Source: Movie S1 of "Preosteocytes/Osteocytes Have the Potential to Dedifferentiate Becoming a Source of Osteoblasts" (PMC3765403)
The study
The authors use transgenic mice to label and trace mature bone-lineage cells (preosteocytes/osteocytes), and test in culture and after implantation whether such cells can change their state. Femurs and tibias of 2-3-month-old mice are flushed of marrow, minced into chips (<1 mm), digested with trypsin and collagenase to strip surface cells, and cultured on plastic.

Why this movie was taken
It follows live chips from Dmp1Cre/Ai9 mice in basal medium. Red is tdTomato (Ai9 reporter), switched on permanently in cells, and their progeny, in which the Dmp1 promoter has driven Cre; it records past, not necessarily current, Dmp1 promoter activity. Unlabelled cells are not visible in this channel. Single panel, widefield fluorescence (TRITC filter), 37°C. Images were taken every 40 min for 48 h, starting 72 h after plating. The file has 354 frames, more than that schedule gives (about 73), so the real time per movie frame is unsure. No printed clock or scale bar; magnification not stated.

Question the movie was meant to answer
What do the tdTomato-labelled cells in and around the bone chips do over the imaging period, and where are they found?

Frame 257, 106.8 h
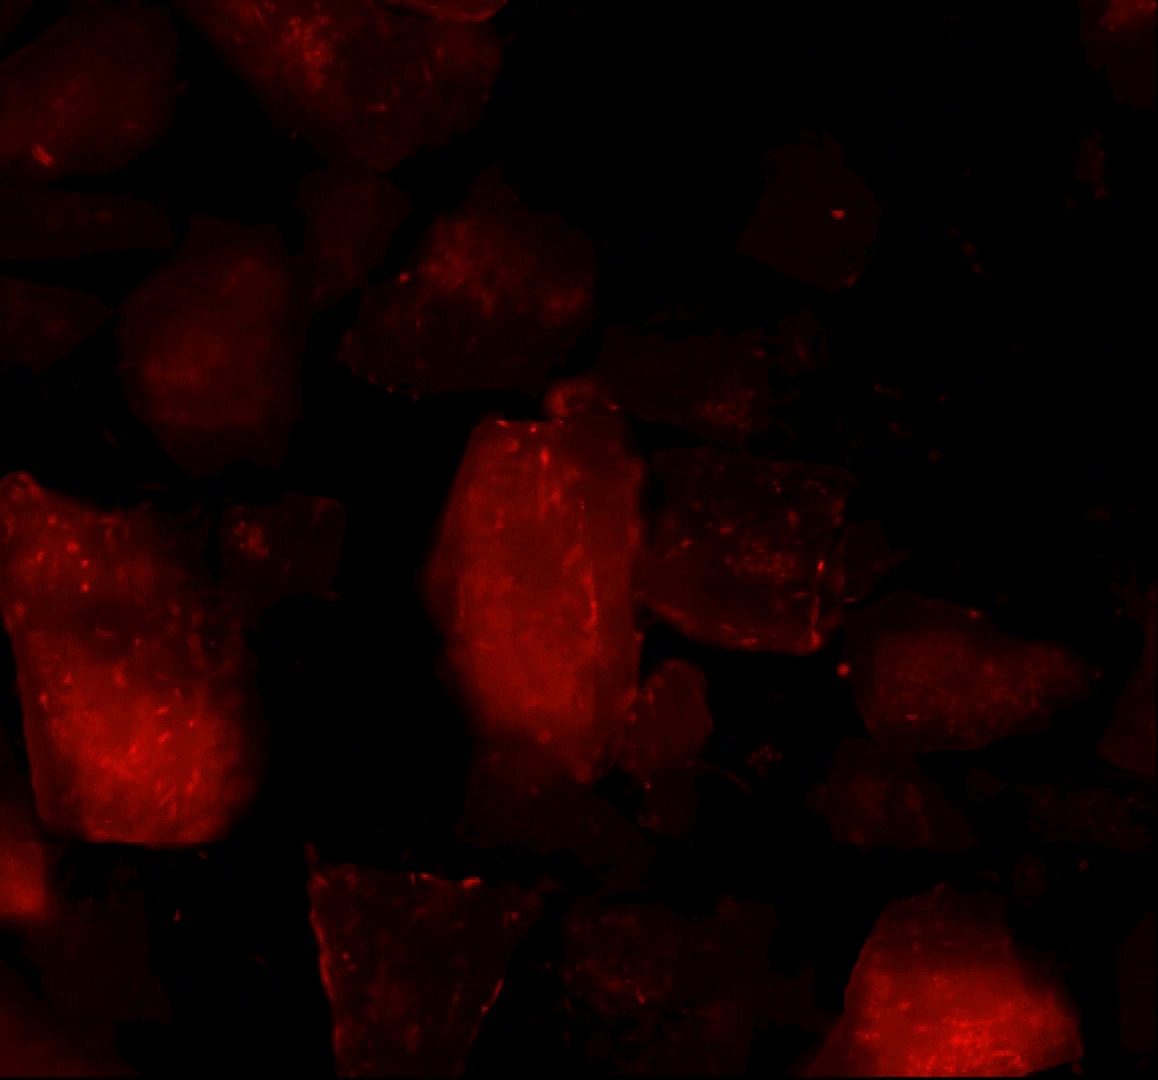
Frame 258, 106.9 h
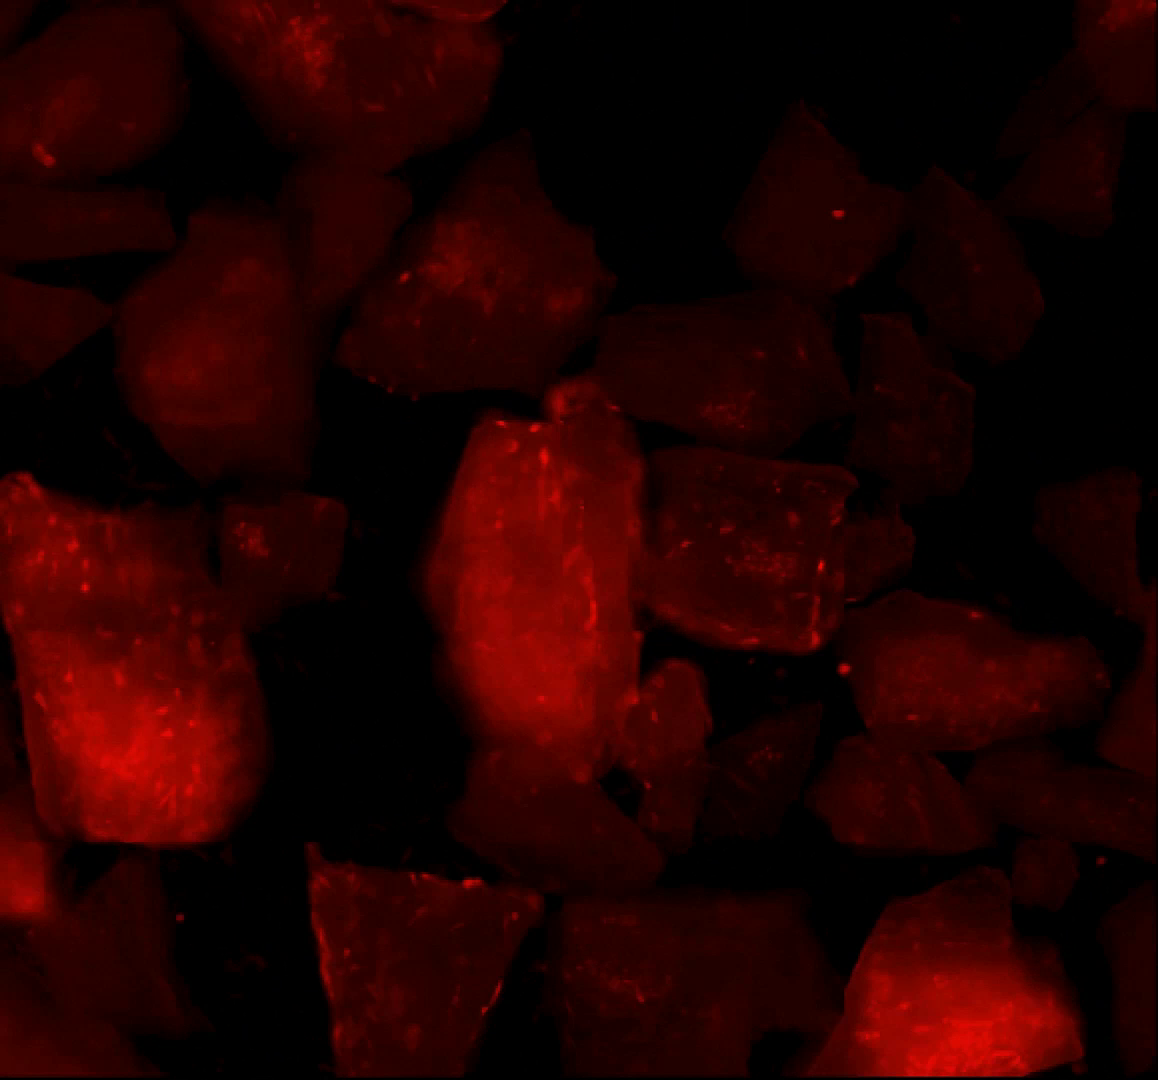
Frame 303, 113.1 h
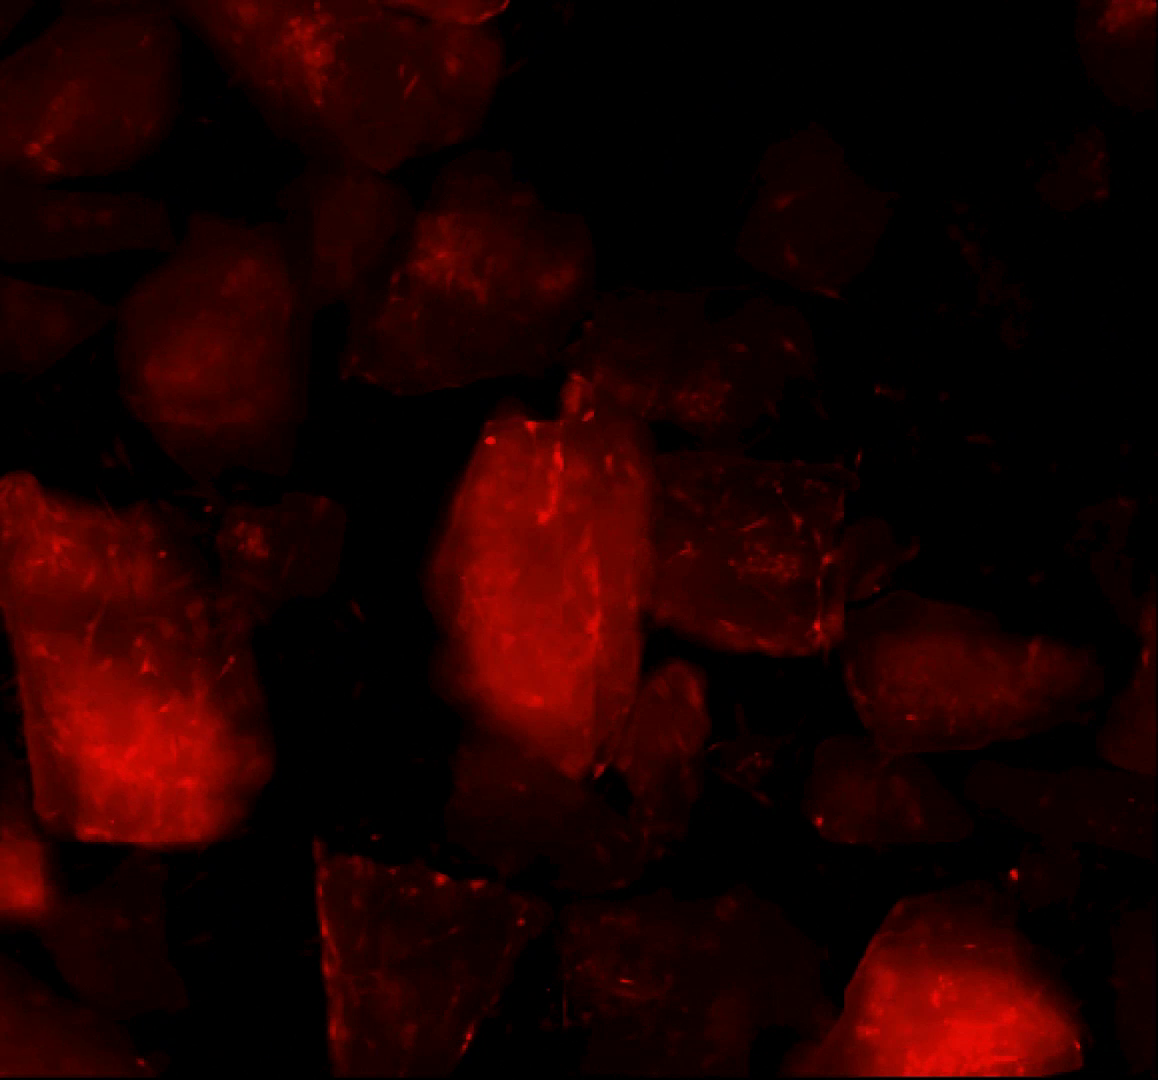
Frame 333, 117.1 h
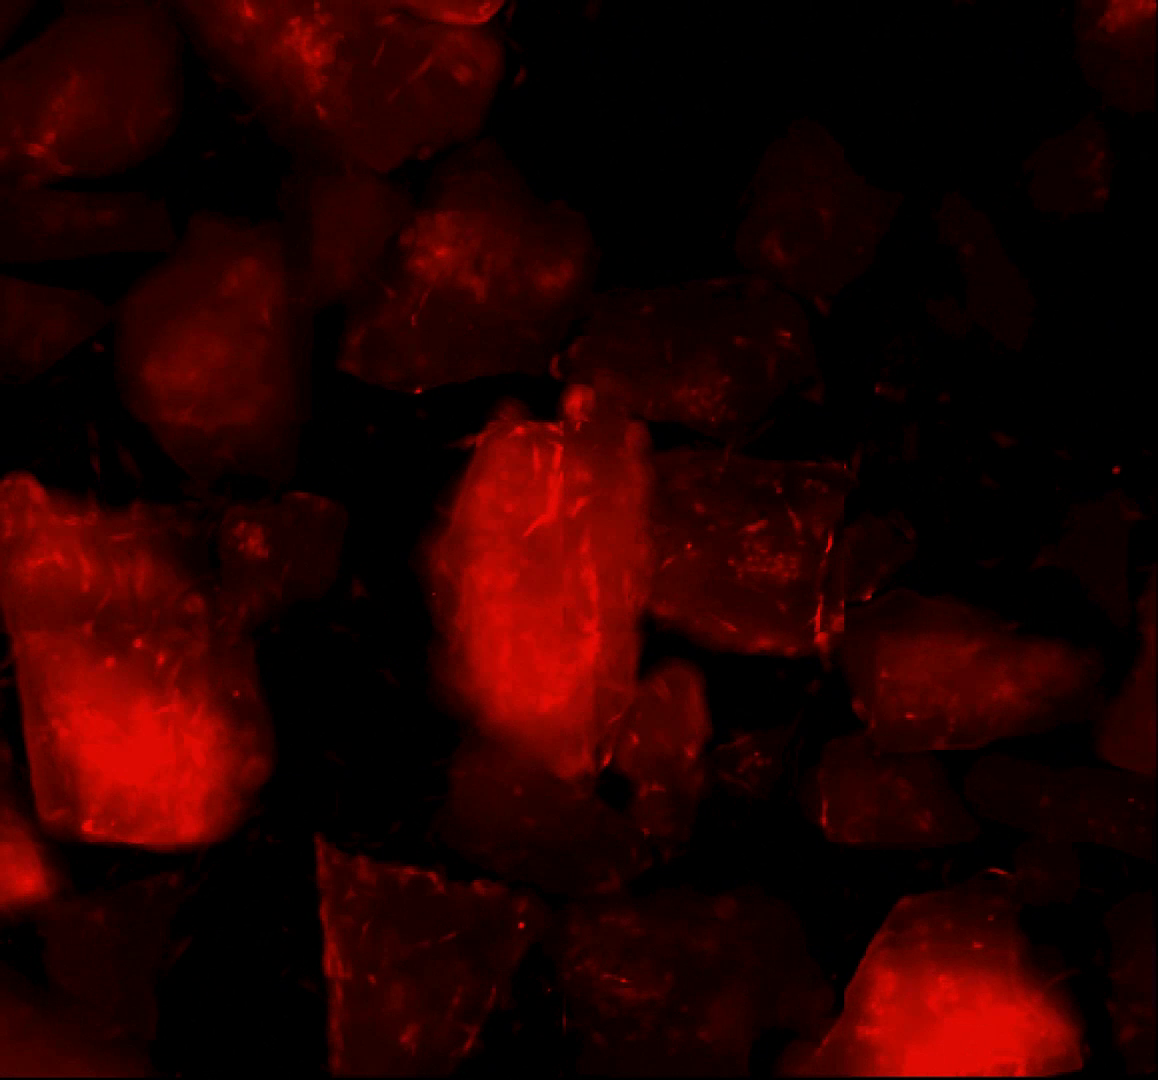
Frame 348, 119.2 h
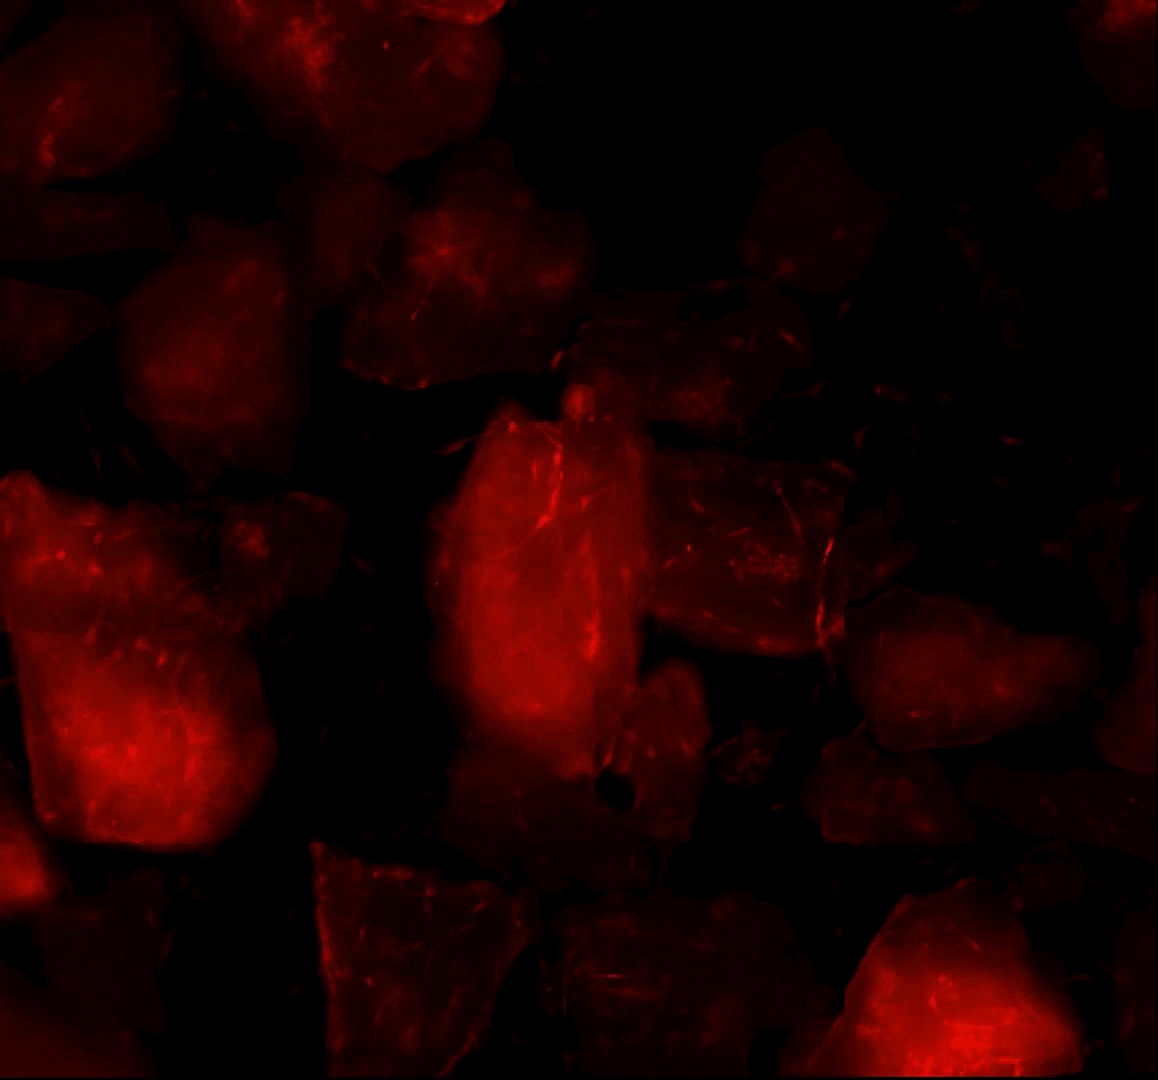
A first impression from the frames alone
A large hollow-looking round body condenses, reaches the corner, and processes then grow out there. Seen: from about 106.3 h a large arc-shaped or ring-like body appears just inside the upper corner. It looks round at 109-110 h, smaller and brighter at 111.7 h, and lies nearer the rim at 113-114 h. It is no longer distinct by 115.8-117 h, when slender processes extend past the same corner. The notes describe the outgrowth but not this predecessor. Inference: one cell may have rounded up inside or on the bone, moved to the edge and re-spread into the outgrowing spindle, which would make it a candidate for following an exit from its start. The focus change near 106 h could produce the ring, and the link to the outgrowth is not proven.

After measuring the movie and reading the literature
Round cell leaves bone chip, as already pictured
In one movie, one rounded red-labelled cell on or in a bone chip tightens into a ball, moves to the chip's edge and crawls out as a long cell; it is the same cell the authors already mark with an arrow in their Figure 3.

What could not be tested comes first. There is one movie, one channel, no depth, no nuclear label and no matrix image, so where this cell started and why it rounds up are open. The claim concerns one event.

The first reader suspected that a hollow-looking round body at the corner of the central bone chip becomes the process that later grows out there. The pixels support this. By eye, a faint spot or arc is present from about frames 196-220 and a cup by 244-250. It is a ring or C about 22 by 17 pixels at 277-291, then a disc. At 299-301 it is a ball about 14 pixels wide, which shifts by about its own width to the edge. It spreads into a wedge from 307, pushes past the edge from 320, and is a separate elongated cell off the chip from 337.

Tracking forward from the ring and backward from the spindle gives the same path at six of six thresholds. No second ball stays behind, and chip drift is at most 0.3 pixel. Of 73 blobs linked the same way, 48 were followed to frame 345, with 40 distinct endpoints; this was the only one off a chip on dark background.

Several measurements weaken details. Overlap drops to 0.40-0.45 at fast steps. The detached spindle carries less signal than the ball. A faint neighbouring rim piece may add to the trailing end. The body grows and brightens before it tightens, but control spots brighten 1.5-2.3-fold too. A focus change near frames 250-252 probably adds to the hollow look, although the arc predates it.

This finding is not new. Figure 3 of the source paper arrows this very cell in eight panels, and the text says labelled cells move to chip edges and onto the dish. Its labels, at 15 minutes per frame, select eight frames that match by eye; the stated 40-minute, 48-hour schedule does not fit them.

The authors infer an embedded origin from histology. Widefield imaging cannot separate a lacuna from a surface or open cavity. The quick shift fits a surface or cavity path better (inference, one cell). The nearest independent paper I opened reports that fully embedded cells did not appear to gain motility under hormone, and considers exit plausible only near the surface. What is left as new is a measured shape sequence and a clock discrepancy.

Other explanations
1. Focus or gain artefact. For: detail falls across several chips around f250-252; display jump at f258; control spots brighten 1.5-2.3-fold with the body. Against: the arc exists at f244-250, and movement and outgrowth follow while other windows stay steady. As whole explanation 0.03; as contributor to the hollow look 0.5.
2. The process comes from another rim cell and the ball is separate. For: faint rim piece nearby, low overlap at f337. Against: the ball's pixels become the spindle and no ball persists; backward tracking from the spindle returns to the ring at 6 of 6 thresholds. 0.04; minor contribution by a second cell 0.15.
3. Drift, stage jump or mosaic join. Drift is at most 0.3 px. Straight steps near x=563 and y=420 look like tile joins, but my seam test was inconclusive; they do not cross the body's path. Under 0.02.
4. A lacuna or sphere out of focus. It moves and changes shape. Under 0.02.
5. Rounding for division. No daughter pair seen; no nuclear label. 0.03.
6. Same cell, on the surface or in an open cavity rather than leaving a lacuna. Compatible with all pixels, untested. About 0.45.

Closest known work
PMC3765403 (opened): same cell, same event, Figure 3. Left over: only the measured shape sequence and the clock mismatch.
PMC4420268 (opened): PTH makes Dmp1-GFP cells elongate and move; fully embedded cells did not appear to gain motility, and the authors think exit possible near the bone surface but unlikely from deep lacunae. Differs: cultures of IDG-SW3 and calvarial cells, hormone treated, no chip exit shown.
PMC6759523 (opened): live Dmp1-Cre/tdTomato calvarial cultures; motile labelled cells (mean 4.8 um/h early, 0.7 um/h in mineralising cultures). Differs: embedding, not exit.
PMC6761144 (opened): osteoblast-osteocyte switching in culture; cites the source paper for exit from lacunae; no chip-exit movie in the passages read.

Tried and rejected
- Low-threshold nearest-blob tracking merged the body with rim and halo after f302; replaced by overlap linking.
- Gradient search for mosaic joins was dominated by codec blocks, and the step test was inconclusive.
- The dim dome above the straight edge as a duplicate of the body: rejected, it stays at x about 500-515 while the body leaves.
- Brightening as evidence of rising from depth: not usable, since seven control spots brightened 1.5-2.3-fold too.
- Other exits in the same movie: backward linking gave no second unambiguous case, and 48 of 74 off-chip blobs were lost on the way, so this is not evidence that such exits are rare.
- Physical speed not given: scale and clock unsure.
- Literature search for rounding before egress found nothing closer.

